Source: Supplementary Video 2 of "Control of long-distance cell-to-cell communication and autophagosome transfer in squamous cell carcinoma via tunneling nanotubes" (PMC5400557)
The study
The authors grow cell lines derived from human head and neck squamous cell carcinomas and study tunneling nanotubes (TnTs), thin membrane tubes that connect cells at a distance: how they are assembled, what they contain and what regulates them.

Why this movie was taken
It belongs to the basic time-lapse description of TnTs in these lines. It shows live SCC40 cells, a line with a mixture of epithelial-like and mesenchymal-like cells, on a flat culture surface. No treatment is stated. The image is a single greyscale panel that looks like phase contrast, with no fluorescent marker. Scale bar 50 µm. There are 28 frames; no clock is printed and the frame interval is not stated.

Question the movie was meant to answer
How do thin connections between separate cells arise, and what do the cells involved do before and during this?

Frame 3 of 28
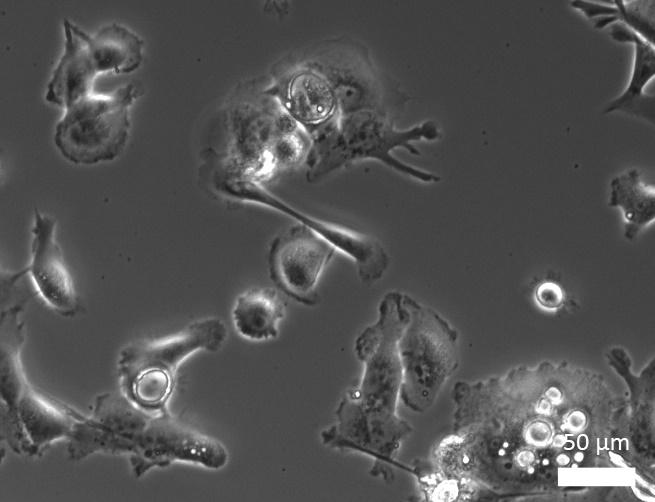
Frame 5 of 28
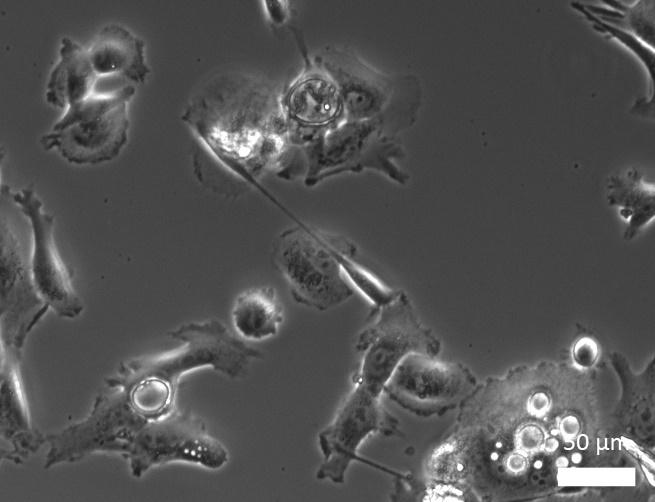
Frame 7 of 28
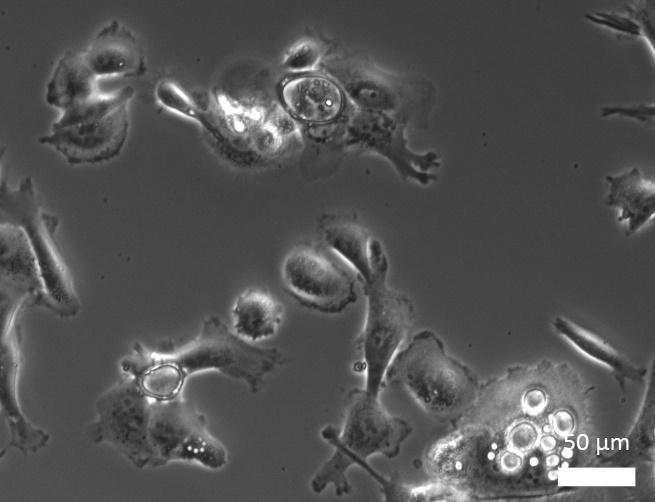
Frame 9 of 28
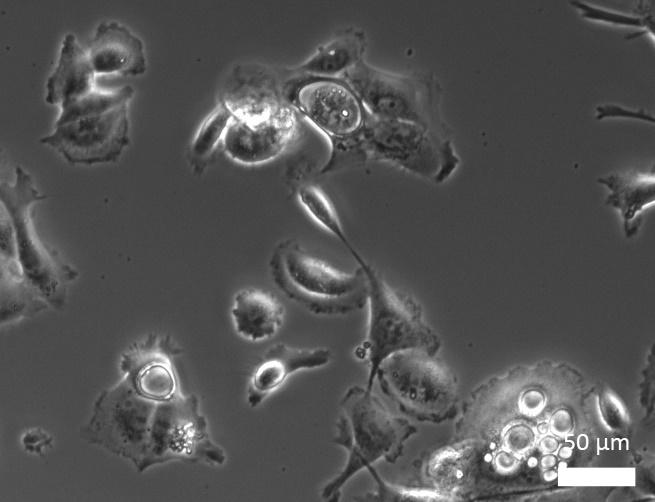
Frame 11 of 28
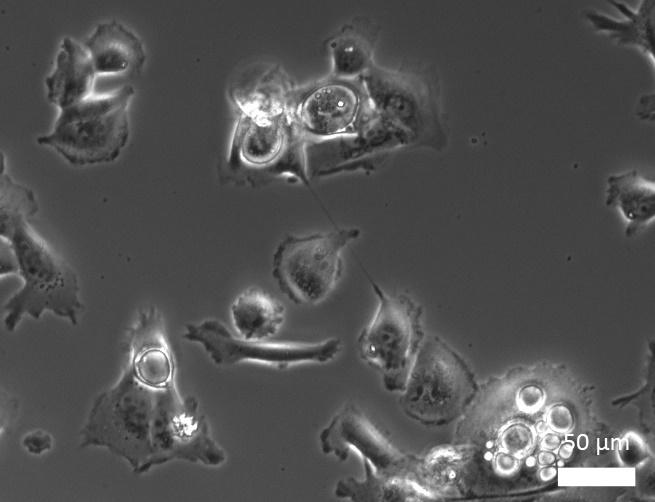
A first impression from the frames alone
After the first thread fails, the departing body reverses, crawls back to the cluster and draws the longer-lived thread behind it. Frames 4-6 show the two ends of the spindle pulling apart while its waist thins. The thread is gone in frame 7. By frames 8-9 the lower body has a front facing the cluster it had been leaving, and its new rear is the contact with the upper cell of the lower group. In frames 10-11 it reaches the cluster margin and the rear contact has become the long thin thread. One loss of tension is thus followed by a polarity reversal and a second tether at the opposite pole. Release of membrane tension is known to allow new protrusion in migrating cells; that thread rupture triggers reversal here is inference. Chance turning of a very motile cell is the main alternative, since this is one event.

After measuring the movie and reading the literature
Cell probably turned back before its thread broke
One cancer cell crawling out from a cluster on a thin tether met another cell and turned back, drawing a second tether behind it; its new leading edge seems to appear while the first tether is still intact, so the break is unlikely to have caused the turn.

The cause of the turn is untested: no tether was cut and no label marks whose membrane is whose. What follows rests on one cell in one movie.

The sequence the first reader described is there. A body leaves the central cluster stretching a thread, measurable in frames 5 and 6 and gone in frame 7. The body then advances to the cluster, its front 51, 62 and 73 µm from the lower contact in frames 6 to 8, while its rear contact thins into a second thread.

The proposed trigger, release of tension when the thread breaks, is probably in the wrong order. In frame 5 the body's tip meets the lower cell. In frame 6, with the thread still continuous, a ruffled fan already lies on the cluster-facing side. Foreground there rises from 0.27 to 0.77 with empty control boxes at zero, although an earlier, badly calibrated threshold missed it. The fan could belong to a neighbour; then the order is unresolved.

Other cells weaken the rupture idea. In Video 1, 0 of 2 bodies whose tethers broke turned back within the three or so frames left. In the same movie a free cell with no tether approached, touched, turned and drew a tether. Here another tethered body turned back with its tether still intact.

Contact-induced repolarisation fits best, and published collisions run in the same order. But it is not secure. Only 2 of 5 clear contacts were followed by turning; in three the cells stayed together or overlapped. Published work also shows that some cell pairs do not repel. I put contact at about 50%, chance turning at 35% and rupture at 8%.

Much of this is in print. Supplementary Figure 3 uses panels matching frames 7, 10 and 14, labelled 0, 35 and 100 minutes, with arrows on this body and its lower partner. Figure 1E plots the Video 1 cell approaching, leaving and trailing a tether. The text searched describes dislodgement and does not discuss reversal or rupture as a trigger. Nanotube stretching and breakage during migration is known.

What is left is small: one cell that seems to begin its turn while tethered, then loses one tether and makes another. Faster labelled imaging, with tethers cut away from any collision and sham cuts, would separate the explanations.

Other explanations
1) Spontaneous turning or shuttling, about 35%. For: a tethered body leaves the cluster in f18-f19, shows a side lamella in f20 with its tether intact and is back by f21; a left-hand spindle extends to f14 and has withdrawn by f15. Contact is followed by turning in only 2 of 5 cases. Against: both turns scored coincide with a contact. Neither shuttling case is free of nearby neighbours.
2) Thread rupture triggers the reversal (first reader), about 8%. For: the front keeps advancing after f7; tension could have slackened before visible rupture, and rupture may help a turn already begun. Against: fan in f6 with thread intact; 0 of 2 ruptured tethers in Video 1 followed by return; an untethered cell turns anyway. Limit: the Video 1 bodies were a different line (SCC38), touched each other, and were followed for only about three frames.
3) Elastic recoil along thread 1, about 3%. Against: a ruffled front advances after the thread is gone, on a different line.
4) Attraction to the cluster or other cues: about 4%, untested.
Caveat on timing, about 15%: the f6 fan belongs to a neighbour. A small lobe at the right in f7 looks like the lower cell's. The order of front and rupture would then be unresolved between f6 and f7.

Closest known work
Nearest: PMC5400557 (opened), same movie, thread 2 by dislodgement; thread 1 and the turn are not shown for this cell.
PMC5988567 (passages opened): colliding neural crest cells lose protrusions at the contact, form new ones away from it as they pull apart, thin the contact and separate. Same order; differs in cell type and lack of a long thread.
PMC4398973 (passages opened): hemocyte collisions; laser release of tension during collision moves the body away from the cut. Tension at the collision contact, not a rear tether.
PMC6589087 (passages opened): fibrosarcoma cells are repelled by epithelial cells but not by each other; shows contact responses depend on the pair, and counts against assuming repulsion here.
PMC9030013 (passages opened): nanotubes stretch, thin and break as cells move apart, remnants retract; no reversal in passages read.
PMC4900667 (passages opened): neutrophil membrane tension inhibits secondary fronts; plausibility only.
PMC4058079 (abstract only): repulsion between prostate cancer cells.
Left as new: only that one cell turned while still tethered and lost one tether as it made another.

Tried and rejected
Automatic front position in f4-f5: the line crosses the oval cell. Per-frame foreground threshold: f6's calibration patch was contaminated (threshold 5.84) and gave only 0.06 in the fan box, opposite to my reading; a fixed threshold of 2.2 gave 0.77 with clean null boxes. Automatic lifetime of thread 2: detection fails while traces are visible. Automatic body segmentation in Video 1 merges touching cells in f5-f7, f10, f12-f13, so contact frames were read by eye. Left-hand spindle near the lower cell (f12-f14) and small spiky cell near the oval cell (f16-f20) were not counted because contact or outcome is unclear. No random-turning rate was computed. Searches on tether rupture, retraction, nanotube breakage and severing returned no title or abstract reporting rupture-triggered reversal.

